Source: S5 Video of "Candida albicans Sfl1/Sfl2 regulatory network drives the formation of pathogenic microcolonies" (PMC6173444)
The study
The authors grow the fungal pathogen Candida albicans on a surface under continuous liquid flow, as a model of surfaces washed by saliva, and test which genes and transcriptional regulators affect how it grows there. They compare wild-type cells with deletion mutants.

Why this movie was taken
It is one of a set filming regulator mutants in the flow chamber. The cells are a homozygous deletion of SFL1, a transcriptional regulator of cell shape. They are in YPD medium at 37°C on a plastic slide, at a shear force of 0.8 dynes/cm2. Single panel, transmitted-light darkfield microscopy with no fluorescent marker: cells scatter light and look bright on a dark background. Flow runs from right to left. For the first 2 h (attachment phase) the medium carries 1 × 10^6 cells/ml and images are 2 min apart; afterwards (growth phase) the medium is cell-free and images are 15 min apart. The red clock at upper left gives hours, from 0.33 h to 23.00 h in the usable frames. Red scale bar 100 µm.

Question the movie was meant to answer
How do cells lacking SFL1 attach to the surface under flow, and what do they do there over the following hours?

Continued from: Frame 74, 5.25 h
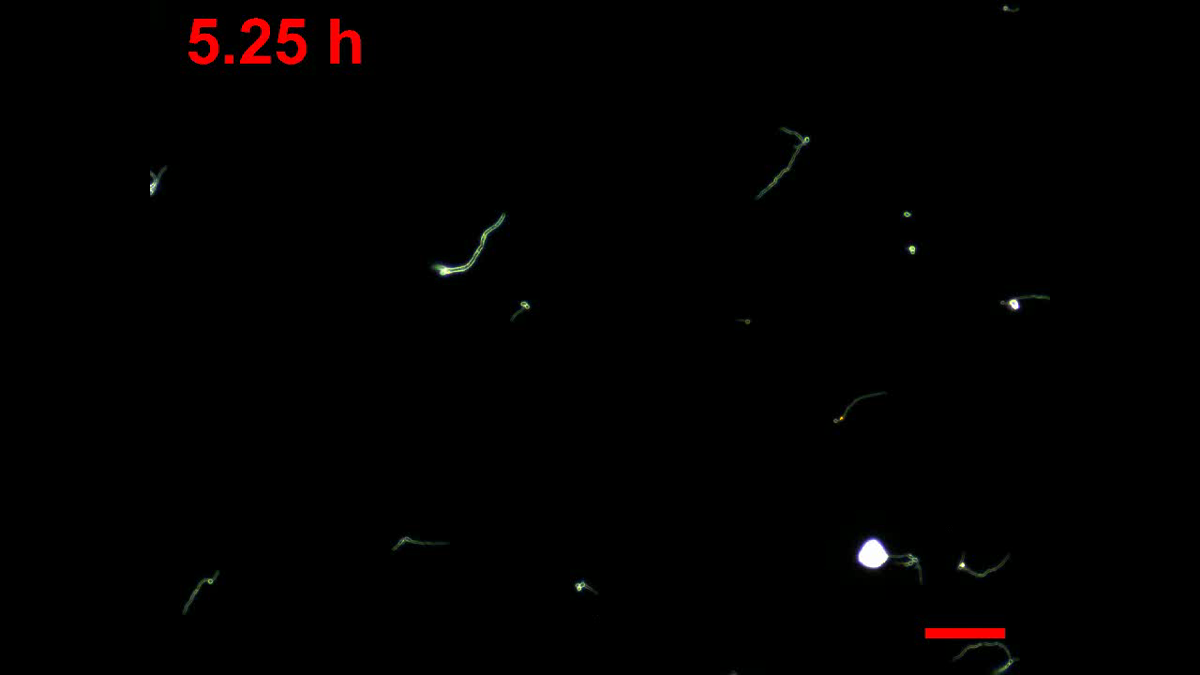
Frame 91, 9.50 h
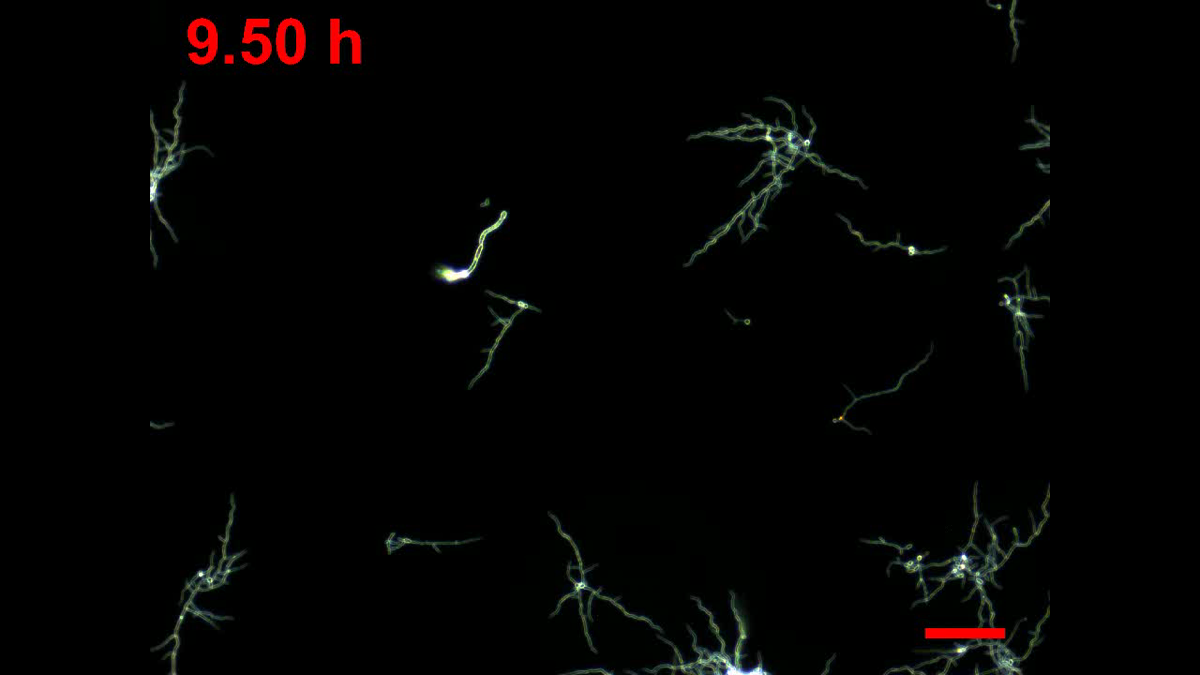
The mutant's anchored survivors now grow into branching microcolonies, with little lasting capture. The germ-tube cell measured at about 95 µm now carries a longest filament of about 215 µm, roughly 28 µm/h. Most early extension is at tips. From about 6.5 h side branches multiply behind them, probably from subapical compartments, so each colony gains growing tips and fills in faster. Filaments radiate upstream, downstream and across the flow, so shear does not prevent branching in any direction. A rounded cell that looked dormant germinates by about 5.75 h, while another barely elongates, showing uneven timing.

Weakly held material still comes and goes: the large aggregate leaves by 5.50 h, yet the filaments it rested against stay and branch. A short cell chain rests on the plastic from 8.00 to 8.50 h and then goes, and a small cell lodges by 9.25 h.

The thick, smooth filament, my 110 µm lobed group, grew at about 25 µm/h until about 4.75 h. Its tip then slows, adds only a few micrometres by 7.75 h and never branches here. It is therefore a living filament that stalled, possibly damaged or dead, not debris, and it still snags material. Without wild type, none of this can be credited to SFL1 loss.

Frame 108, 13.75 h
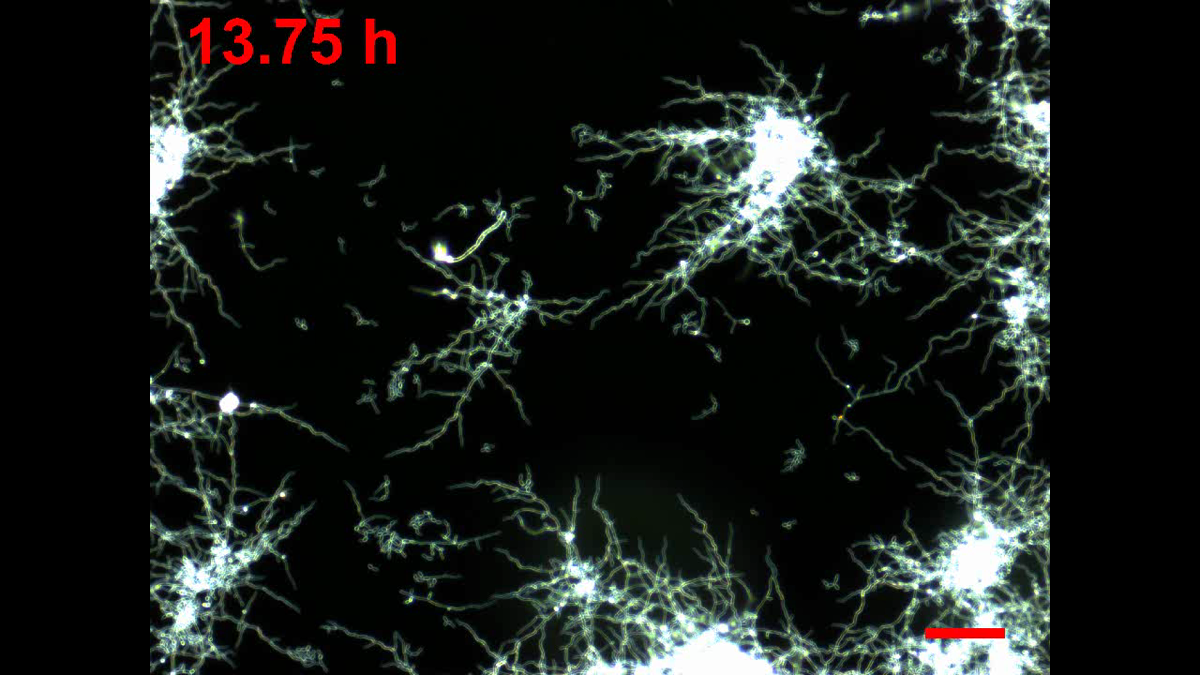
The mutant's colonies are now thickening, and the surface is being seeded again. Individual tips keep advancing at roughly 30 µm/h, close to the earlier rate, but repeated branching multiplies the tips, so biomass rises fastest after about 12 h. Colony centres become dense enough to saturate scattering, probably through interior branching, upward growth and possibly lateral yeast budding, which cannot be resolved here. Neighbouring colonies interlace their filaments, closing gaps near the upstream edge.

From 10.25 h, and especially after 11.5 h, small cells or chains lodge on bare plastic, and several branch into tufts. The incoming medium is cell-free, and in a related version of this flow system it is filtered before it recirculates (PMC5715965). Colonies upstream, in or beyond the field, therefore probably shed these cells, although growth in the inlet tubing is possible. Colonisation has resumed, probably from the fungus's own progeny. A dense body about 25 µm wide also lodges by a downstream filament by 12.50 h and stays.

Growth remains uneven: one tiny germinated cell and the thick, smooth filament barely change.

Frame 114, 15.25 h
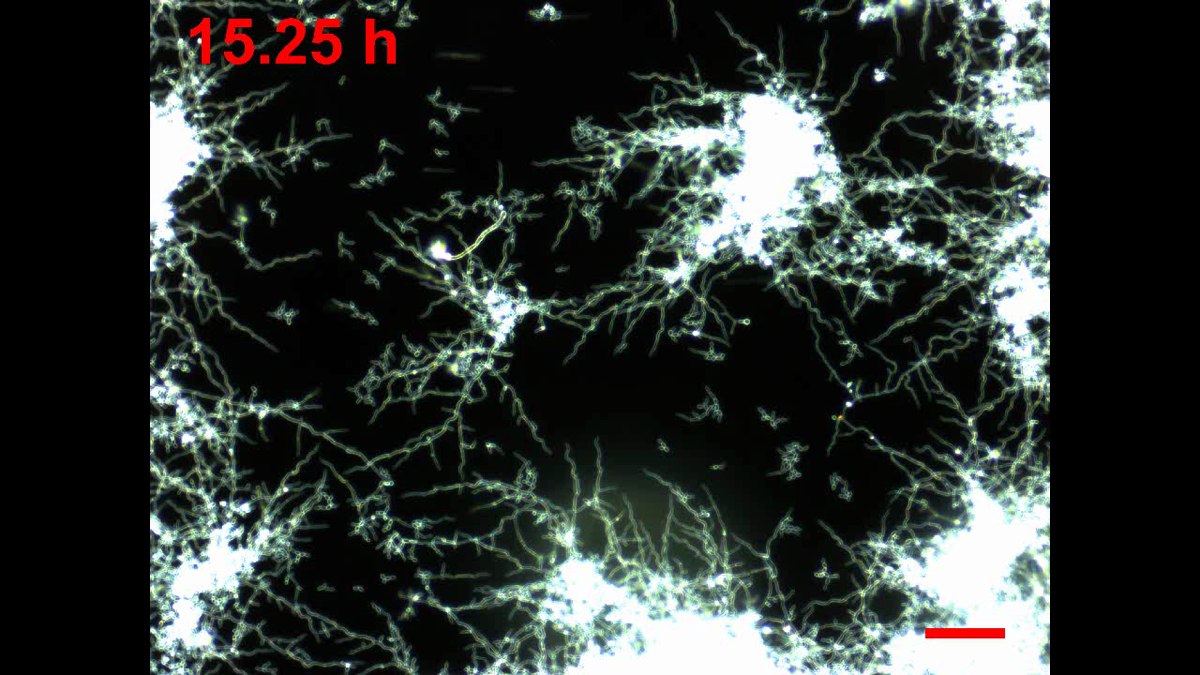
The mutant's colonies are now thickening faster than they spread. The dense core of the upper colony widens from roughly 90 to 160 µm, and two cores at the lower edge merge, although saturated scattering exaggerates their size. Followable tips still advance only about 30-35 µm/h, so the extra mass comes mostly from behind them: side branches multiply, and short, knobby outgrowths crowd the older filaments. Some may be lateral yeast buds, but upward growth and cell trapping could contribute. Neighbouring colonies interlace further, probably bracing each other against shear.

Seeding continues: new small cells and chains lodge on bare plastic, and earlier settlers branch into tufts. Faint streaks along the flow show cells passing in supposedly cell-free medium, which supports shedding from established growth upstream.

The dense body I said stays by a downstream filament detaches between 14.25 and 14.50 h, so its hold was temporary. The filaments beneath remain and keep growing, again separating weakly snagged masses from anchored growth. The thick, smooth filament is still unchanged.

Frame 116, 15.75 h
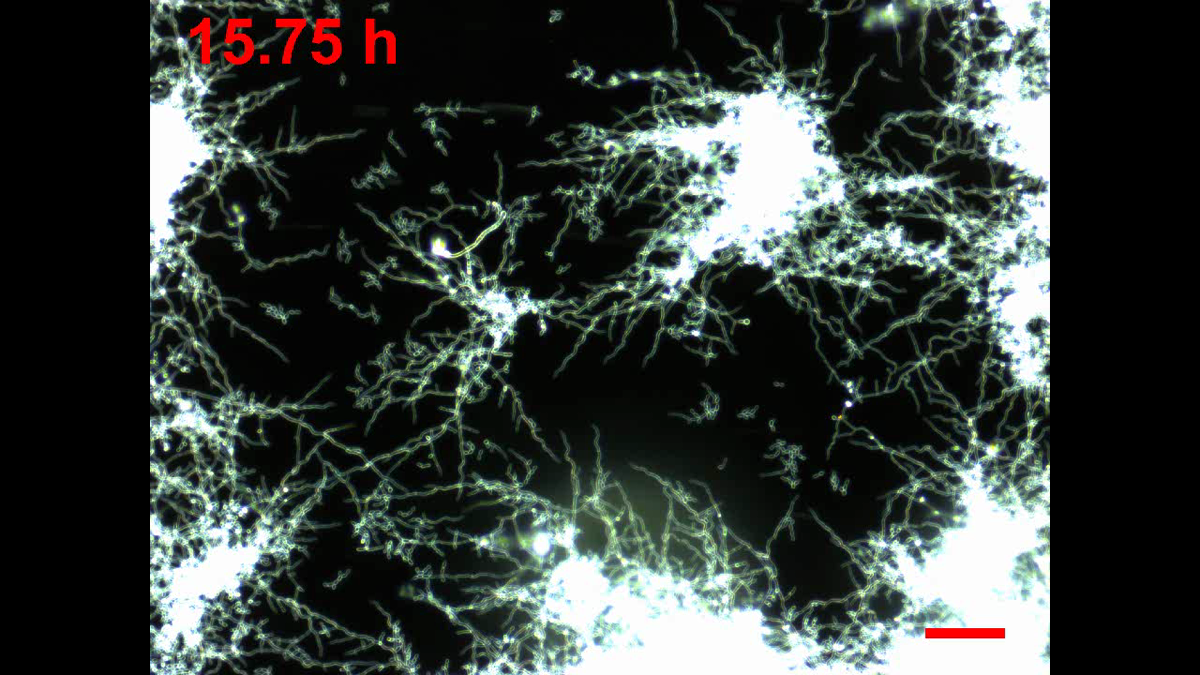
The mutant's anchored colonies survive a probable air bubble. At 15.50 h a smooth-edged, saturated body bulges downstream over the upstream third of the field, and it is gone by 15.75 h. A sloughed mass is less likely given that outline. A moving air-liquid interface pulls on attached cells far harder than steady flow, yet the dense cores and interlaced filaments beneath keep their positions, consistent with firm anchorage and mutual bracing. Whether the air actually touched the plastic cannot be seen.

Loosely held material turns over. A small branched settler just downstream of the lower upstream colony disappears, while larger tufts nearby stay. Some of this could be ordinary shedding. Trapping also continues: a chain about 60-75 µm long extends from the upper colony's downstream side, too fast for growth, and a bright clump lodges against the lower colony.

Growth continues, with free tips advancing about 15-25 µm in this half hour, similar to or slightly above earlier rates.

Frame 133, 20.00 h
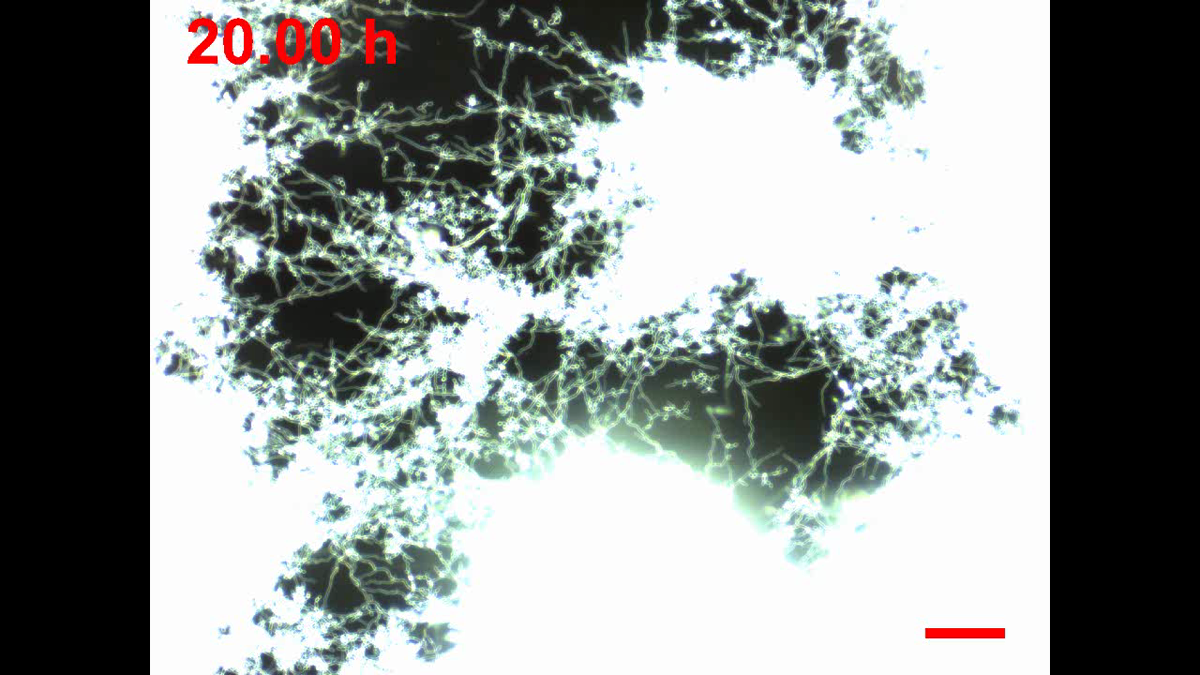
The mutant's separate colonies are fusing into one connected biofilm, mainly through growth of anchored filaments. The lower cores join along their base by about 18 h, and the upper core merges with growth at the upstream edge by about 19 h. Roughly a quarter of the field is still dark at 20 h, mostly the downstream upper part and a central gap. Glare and out-of-focus haze exaggerate coverage, but they also suggest tall, thick growth. Thickening is steady, with no large detachment visible, so nutrient supply and adhesion probably still keep pace.

Bridging precedes filling: a filament from the lower colony meets a strand from its upstream neighbour between 16.5 and 17.25 h. That link persists under flow as branches and short, rounded outgrowths crowd around it. The outgrowths are probably lateral yeast buds, although trapped cells could look similar.

Reseeding now looks less important than I suggested, at least in the central gap: several small tufts there shrink or disappear, probably sheared away, while colony filaments close in. The thick, smooth filament stays unchanged as neighbours bury it, supporting a stalled or dead identity.

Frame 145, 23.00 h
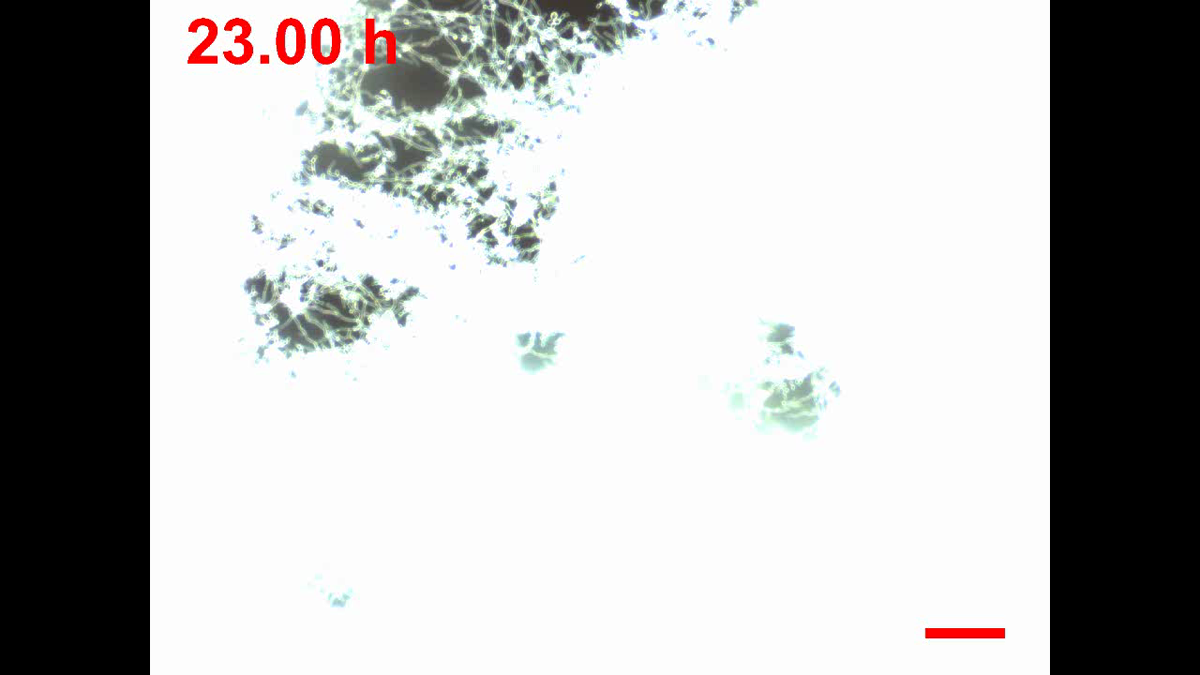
The mutant's growth is closing into a nearly confluent, probably thick biofilm. Remaining gaps shrink steadily from their margins, with no abrupt filling that would point to a landing clump. The large gap between upper and lower colonies contracts from nearly 300 µm across to about 100 µm, and smaller openings near the lower edge almost disappear.

In the downstream gaps, thin filaments first cross the open plastic, then short, rounded cells, probably lateral yeast buds plus trapped cells, crowd around them. Bridging strands keep their positions, so this mesh resists shear while thickening. Some apparent filling is haze and saturated scattering from tall growth, so true surface coverage and single-cell shedding can no longer be judged. No large sloughing is visible, and continued closure gives no sign of nutrient limitation.

Cells lacking SFL1 can therefore attach, filament and build a persistent biofilm under flow. Whether they do so better than wild type needs the comparison movie.

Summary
Colonisation under flow depends on the balance between capture, detachment and growth in place. From 0.33 to about 1.8 h, cells lacking SFL1 build up slowly on the plastic. Many contacts fail within minutes, some cells stick beside residents, and large aggregates lodge but later leave. Thin processes, probably germ tubes, are faint by about 1.35 h and convincing by 1.83 h. Passing cells disappear once supply ends, but most losses then come in two sudden steps: about 70% of residents between 2.75 and 3.00 h, and nearly half the remainder between 3.75 and 4.00 h. Brief flow disturbances probably caused them.

The survivors filament, their tips advancing at roughly 20–35 µm/h. From about 6.5 h, side branches multiply the growing tips, and colonies radiate in all directions, including against the flow; one early filament stalls near 110 µm after about 5 h. After about 10 h, cells and chains lodge again in nominally cell-free medium, probably shed upstream. Cores thicken as filaments interlace and short, rounded outgrowths crowd around them. The colonies keep their positions through a probable air bubble at 15.50 h, fuse by about 19–20 h, and are nearly confluent by 23.00 h. Saturated scattering exaggerates late coverage.

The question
The movie answers what the mutant does. Cells lacking SFL1 attach sparsely and often reversibly (0.33–1.83 h), singly and probably as clumps. A minority persists, germinates in place (1.83–5.25 h), branches into anchored microcolonies (9.50–13.75 h) and fuses into a dense biofilm (20.00–23.00 h). Losing SFL1 therefore blocks neither attachment nor filamentation nor biofilm growth at this shear.

This movie alone has no control. In the wild-type movie of the set, far more cells attach (bright coverage about 10% of the field at 2 h, against about 1% here), but many later detach and open plastic remains at 23 h. The mutant thus starts sparser and ends denser in this pair of single fields. In other work using a similar flow system at 23°C, Δsfl1 cells attached as well as wild type but filamented far more and detached less, giving much faster late growth (PMC6707306). Reduced detachment may explain the dense outcome here; the sparse start may be specific to this run. True hyphae remain unresolved from pseudohyphae, and saturation hides late thickness, coverage and cell shedding.

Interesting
1. A few filamenting founders outlast most early settlers through both sudden losses, while compact masses beside them shed. Filamentation may strengthen anchorage, or firmly bound cells may simply survive long enough to filament. The pattern is fairly sure, the cause is not. Track cell fates under stepped shear, adding deletions of *ALS3*, *HWP1* or a hyphal regulator such as *EFG1*.

2. Late settlers form short, branched tufts, and several in the central gap later shrink or disappear. They may be yeast or pseudohyphal progeny that hold less well than the founders. Late settling is fairly sure, its source only probable. Collect effluent, stain septa with calcofluor white, and seed differently tagged strains upstream.

3. Dense aggregates arrive within minutes, and some hold for half an hour or longer before leaving. They could reflect flocculation, which might spread biomass, but debris is possible, and similar bright bodies lodge in the wild-type movie, so a link to SFL1 is weak. Confidence is low. Image the inoculum beside wild type, stain it for cells, and test adhesin deletions or sonicated inocula.

